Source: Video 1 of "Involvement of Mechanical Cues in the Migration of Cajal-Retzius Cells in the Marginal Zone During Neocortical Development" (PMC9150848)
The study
Cajal-Retzius cells are early-born neurons that arise in several regions of the embryonic brain, including the cortical hem (CH) and the pallial subpallial boundary (PSB), and spread over the cortical surface. The authors ask whether tissue stiffness and the cells' own mechanical properties affect this migration.

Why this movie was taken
It belongs to the experiments in which small pieces of CH or PSB, cut from embryonic day 12.5 mouse brain slices, are cultured between a collagen base and a Matrigel top layer of chosen concentration. Left panel: CH explant; right panel: PSB explant. The label 7.8 most likely means 7.8 mg/ml Matrigel. The images look like transmitted light, with no fluorescent marker visible. Explants in this assay were kept for 2 days in vitro; frame interval and movie length are not stated. A scale bar at lower right of the PSB panel is not fully legible.

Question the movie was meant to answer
What do cells at and around each explant do over time in this gel, and how do the two explants compare?

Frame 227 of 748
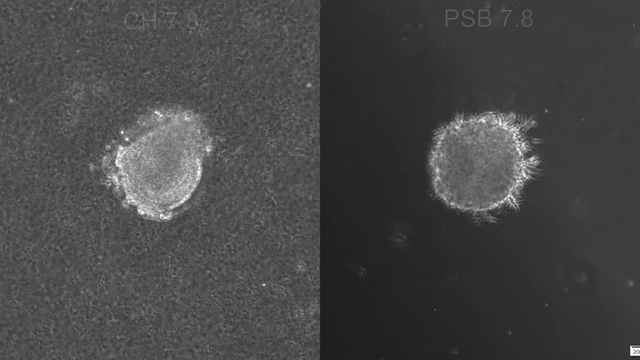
Each explant is a piece of embryonic day 12.5 mouse brain, a dense mix of progenitors and newborn neurons that should include Cajal-Retzius cells. In the embryo these neurons leave the cortical hem or pallial-subpallial boundary (PSB) and spread tangentially beneath the pia, extending leading processes and pulling the cell body along behind. Here they must instead enter Matrigel, a laminin-rich matrix that offers adhesion. Such gels are probably softer than the tissue itself (about 6 Pa in one report, PMC13641166, against 1400 Pa at the apical surface of embryonic mouse cortex, PMC5122735), so a denser mesh at 7.8 mg/ml may oppose a cell as much through small pores as through stiffness. The experiment asks whether cells from each source can push through it.

As the clip opens, after a title card that calls the migrating cells Cajal-Retzius cells, the two tissues already differ. The PSB explant is compact and rounded, and its rim bears a fringe of fine, tapering, radial streaks, longest and densest along one flank. These are probably leading processes or elongated cells leaving side by side; without a marker, I cannot separate them from axons or confirm identity. The hem explant has no comparable fringe: much of its border is smooth, with rounded cells or blebs clustered along one side and one body just clear of them, which could be early emigrants or cells damaged by dissection. The grainy gel texture around it could hide thin processes. Neither explant has yet released cells far into the matrix.

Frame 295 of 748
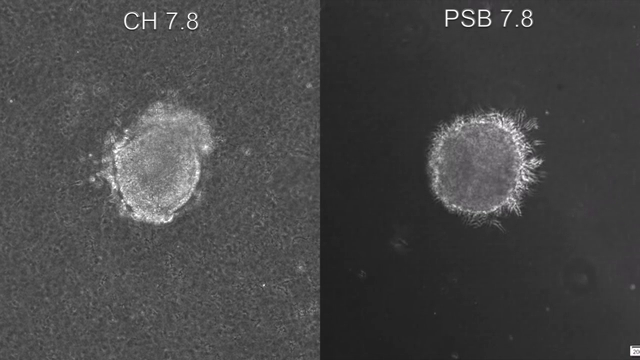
The hem explant is now releasing its first migrating cell. From the flank where rounded cells clustered, a slender process reaches into the gel; an elongated body then follows along the same line and clears the rim, with a rounded body close behind. Process first and cell body second is how migrating neurons usually advance, which makes damage alone a weak explanation for the cluster. Other cells there begin to spread outward too. The lobe at the top bulges slightly, and faint radial streaks appear beyond it late on. Advance is short and patchy, with the opposite lower border still mostly smooth, and a focus shift may account for some of the softening of the rim.

The PSB explant keeps its compact core while its fringe deepens slightly, by roughly a seventh, mostly along the lower border. Its streaks therefore do gain ground in this gel, as a broad front and without cells breaking free.

The PSB's larger fringe at the opening should not be read as an earlier start in culture time: the PSB picture refreshes about three times as often as the hem picture, so the two recordings may not share a clock.

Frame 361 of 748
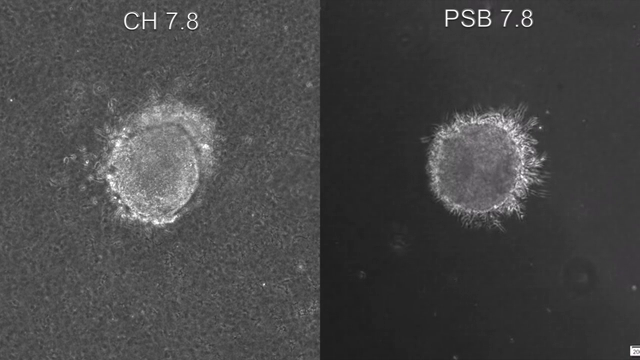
More hem cells are now separating from the tissue and moving off individually. The first emigrant runs nearly straight outward by two to three body lengths, lengthening and shortening as it goes, and several small rounded or elongated bodies follow clear of the rim on the same flank, with gaps behind them. Another slender pair has appeared near the upper shoulder. This directed movement shows live migrating cells rather than shed debris, though identity remains unproven.

Meanwhile the hem's upper lobe resolves into a loose crescent around a rounder, sharply bounded core. Probably less adherent cells are spreading outward from a more cohesive mass, perhaps at another depth, since the crescent is blurred; a focus change could exaggerate the boundary. The lower border releases few cells.

The PSB fringe fills in and lengthens modestly along the top and one flank, and a process or cell now projects from the formerly quiet opposite shoulder. Most of its outgrowth stays connected to the rim, so the PSB extends a broad front while the hem sheds scattered cells.

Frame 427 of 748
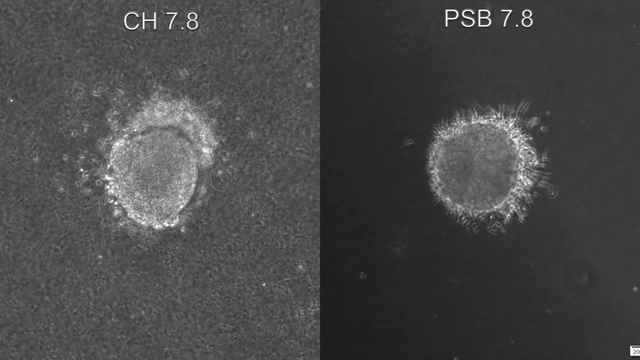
The PSB explant now releases individual cells too. The projection on its quiet shoulder proves to be a migrating cell rather than an axon: it detaches as a slender body aligned with its path and moves steadily outward, leaving clear gel behind it. Its length and streaked look match the elements of the fringe, so much of the fringe is probably elongated cells packed side by side rather than bare processes. A few rounded bodies also lie just beyond the fringe on the busier flank. This gel therefore does not block whole cell bodies. The fringe keeps deepening gradually, mainly on the lower and busier sides, but its cells stay close together, so departure may be limited by adhesion to neighbours as much as by matrix resistance.

Hem cells disperse farther and more loosely. The first emigrant stops heading straight out and bends its course to run partly around the explant, so outward bias weakens with distance or the cell meets a new cue. More separated bodies, some elongated, occupy the gel beside the active flank and upper shoulder, and a few appear along the lower and opposite borders, so emigration is becoming less one-sided. The cleft between core and crescent also widens slightly while the core keeps its size, so the looser layer is spreading away rather than the core shrinking, though different depths could contribute. Cajal-Retzius identity remains untested in both.

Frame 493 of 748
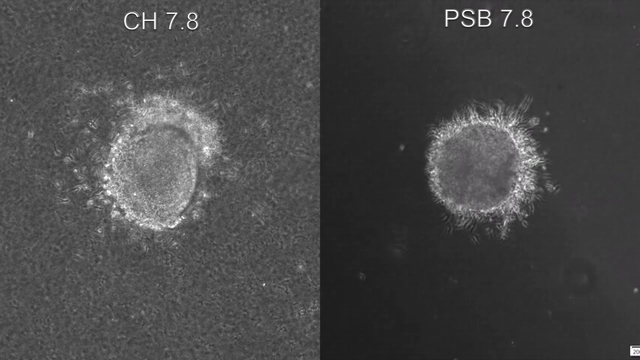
Hem emigrants are changing shape as they travel, which is the behaviour of live, motile cells. Along the active flank, several bodies stretch into slender, bent forms midway through the interval, and by its end many there look shorter and rounder. This could reflect saltatory migration, in which neurons extend a leading process and then pull the soma forward, though cells turning or leaving the focal plane would look similar. The outermost cell does the same while moving about two body lengths, now mostly around the explant rather than away from it, so its small gain in distance reflects its heading, not arrest. The hem's halo is fuller, with more cells near the upper shoulder and lower borders. The cleft does not clearly widen and the core does not shrink, so compaction of the core gains no support.

The lone PSB cell advances only slightly and shortens from a slender body to a compact one, so it may be pausing, rounding up or dying. PSB outgrowth lengthens modestly along the lower border, and a body beyond the busy flank moves a little farther out. The PSB still advances mainly as an attached fringe, while the hem disperses as separate cells.

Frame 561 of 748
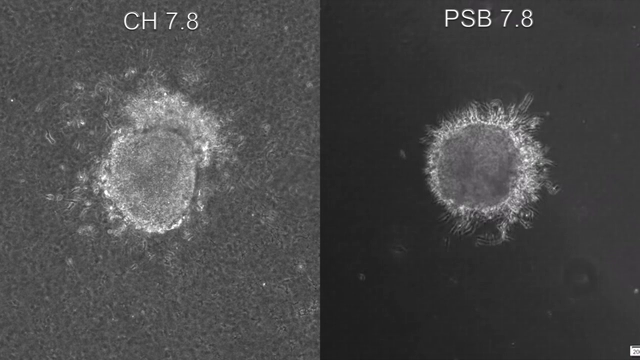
Hem cells now leave partly in file. Along the active flank, several elongated bodies line up into a short radial row whose outermost member moves a little farther into the gel, while a slender pair higher up gains some ground early and then stalls. Followers may be using a path opened by leaders, or neighbours may simply have departed from the same spot; continuous contact between them is not resolved. The first emigrant still travels around the explant at almost constant distance from it, so file-keeping is not the rule once cells are far out. The crescent frays outward at its upper edge and looks more radially textured, suggesting that it too is dispersing, while the core changes little. On the far side, bodies sit in a row along the core's border rather than heading outward.

The lone PSB cell is changing direction. It stops gaining distance, drifts sideways around the explant, and stretches again, now pointing along its new course; a dying or arrested cell would not be expected to re-elongate. A rounded body beyond the busy flank also slips back toward the fringe. The PSB lower fringe lengthens, and from the tip of one stalk some processes or cells curve sideways, so outgrowth there is no longer strictly radial. A small tuft extends from the upper shoulder near the lone cell. The PSB front otherwise advances only slightly and stays mostly attached.

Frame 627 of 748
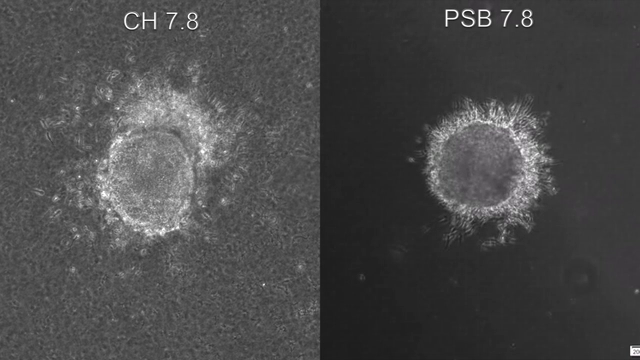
The lone PSB cell has turned back toward its explant. Completing the turn it had begun, it drifts steadily rimward by nearly one body length while nearby specks in the gel stay almost put, so gel movement is an unlikely cause and the cell is still motile. It comes in along a different line from the one it left by, so it is not simply retracing its own track; it may have repolarised at random or answered a cue from the tissue, but neither is tested here. A small body or process also emerges from the rim near it. Along the lower border, a small cluster now spans the far side of a gap but remains joined to the fringe by a stalk, so cells there have spread sideways from its tip rather than left as a free group. Beside it, elongated bodies begin to stretch radially into the gel. Most of the fringe remains attached and deepens slowly.

The hem keeps dispersing, now on nearly all sides. The radial file on the active flank loosens into separately placed bodies, so the row was probably transient rather than a stable chain. The crescent's outer edge frays into radial streaks, and more bodies appear on the formerly quiet far side and below. The core changes little, so this spread comes mainly from the looser periphery.

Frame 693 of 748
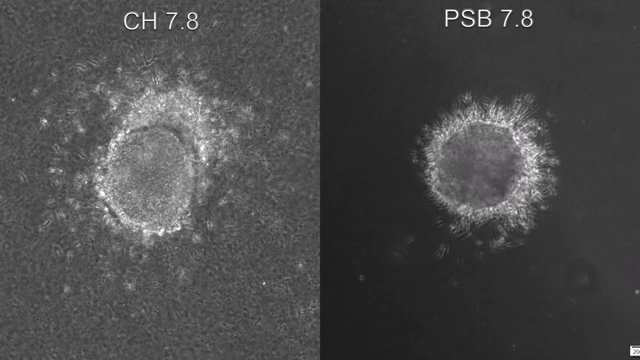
Part of the hem's looser outer layer is now parting from the core on a second side. A shallow seam already ran along the lower border of the active flank; it now lengthens and darkens into a cleft, leaving a thin strip of cells outside it. The core's border there creeps outward rather than pulling in, so contraction of the core is an unlikely cause; sorting by adhesion and outward pull by the migrating cells remain possible. The crescent stays attached at its ends and keeps shedding cells. Slender bodies beyond the upper shoulder now lie farther out, and the halo is broader and sparser, consistent with continued individual migration.

Along the PSB's lower border, cells now break free. One slender, radially aligned body leaves the fringe and crosses more than a body length of clear gel before slowing, and a small radial group beside it also comes clear, so departure there is real detachment rather than lengthening of the rim. The lone cell rounds up and nearly stops just short of the rim, and the advancing outgrowth then reaches it, so the fringe closes most of the remaining gap. Elsewhere the fringe lengthens modestly and remains mostly attached.

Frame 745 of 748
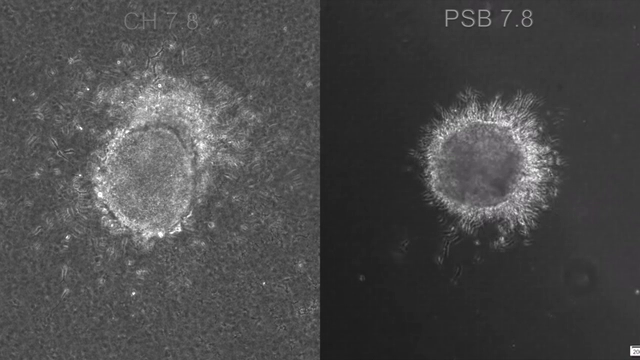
The foremost PSB cell advances in a clear two-step stride. It stays in place at first, sends a thin process ahead into the gel, and then its body shifts forward by about one body length and ends shorter and bent. This is the extend-then-translocate pattern expected of a saltatory migrating neuron, and it shows that a detached cell can keep crossing this gel, though in steps. Nearby, another elongated body emerges behind the small group that left earlier, so cells there form a loose radial file. That only cells clear of their neighbours travel this far fits the idea that release limits departure as much as matrix resistance does, but does not prove it. The remaining fringe keeps deepening at its earlier pace and stays attached.

Hem emigrants become more sharply elongated on the active flank and beyond the upper shoulder. One beside the flank stretches and then appears forked, which could be a branched leading process or two touching cells. The crescent's far side grows more radially streaked, consistent with further dispersal, but neither cleft clearly widens, so peeling of the outer layer has slowed or paused.

The clip closes with the hem dispersed as scattered cells and the PSB mostly as a dense fringe with few escapees. One unlabelled explant each cannot show whether source, dissection or cell type explains this.

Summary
Embryonic cortical explants hold progenitors and newborn neurons. To migrate, a neuron must extend a process, loosen contact with its neighbours and pull its soma through the matrix. No clock is shown, so times are frame numbers, and the PSB picture refreshes about three times as often as the hem picture, so equal frames may not mean equal culture times. At frame 227 the PSB already bore a fringe of fine processes or elongated cells, while the hem had rounded bodies along one flank. A first hem cell cleared its rim before 295, process leading and body following, and several were free by 361. Hem cells then dispersed on nearly all sides by 627 and formed a broad, sparse halo by 745, often elongating or rounding on the way. A loose crescent separated from the hem core by 361 and frayed outward; the core did not shrink but spread slightly, which argues against compaction. The PSB fringe deepened steadily throughout, roughly doubling its depth. One cell left by 427 and had turned back by 627; a few more broke free below the border by 693, and the foremost advanced in a two-step stride by 745. Matrix resistance and neighbour adhesion probably both shape departure, but neither was measured.

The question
Cells from both explants enter this gel, but in different ways. The hem releases many scattered individuals, the farthest nearly one core diameter from the core; the PSB advances mainly as a dense, rim-attached fringe, and its farthest free cell reaches about two thirds of a core diameter. This assumes similar magnification, which the panels do not prove. Frame 227 shows the larger PSB fringe, 295 and 361 the first separated hem cells, 493 and 627 the diverging patterns, and 745 the final contrast. Onset and speed cannot be compared safely without a shared clock. The paper's companion movie at 9.8 shows isolated cells around a PSB explant from its first view and wide dispersal from a hem explant, so the hem's scatter recurs but the PSB's attached fringe is not a fixed trait of that tissue. The movie answers the question partly. With one unlabelled explant each, it cannot establish Cajal-Retzius identity, although the title card uses that name, nor a reproducible regional difference or an effect of stiffness.

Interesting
First, the hem divides into a cohesive core and a loose crescent (361 to 745). This may reflect sorting by adhesion, outward pull by migrating cells, or a cut piece carrying two tissues; contraction of the core is unlikely. The separation is fairly certain; its cause is not. Imaging in depth with cadherin and Cajal-Retzius markers, plus adhesion blockade, would help.

Second, emigrants from both tissues turn. The first hem cell runs straight out, then bends around its explant (367 to 561); the lone PSB cell leaves, drifts sideways, stretches along a new course and returns by a different line (361 to 693). They may repolarise at random, avoid or seek neighbours, or sense a cue from the explant. I am confident of the turns, not of a cause, and these are two cells. Sparse labelling and tracking in bead-marked gel, with and without the explant, could test this.

Third, cells line up in files: transiently in the hem (561) and late below the PSB border (745). Followers may use tunnels opened by leaders. I am confident of the alignment, not of cooperation. Matrix imaging, protease inhibition and laser removal of leaders would distinguish shared paths from chance.

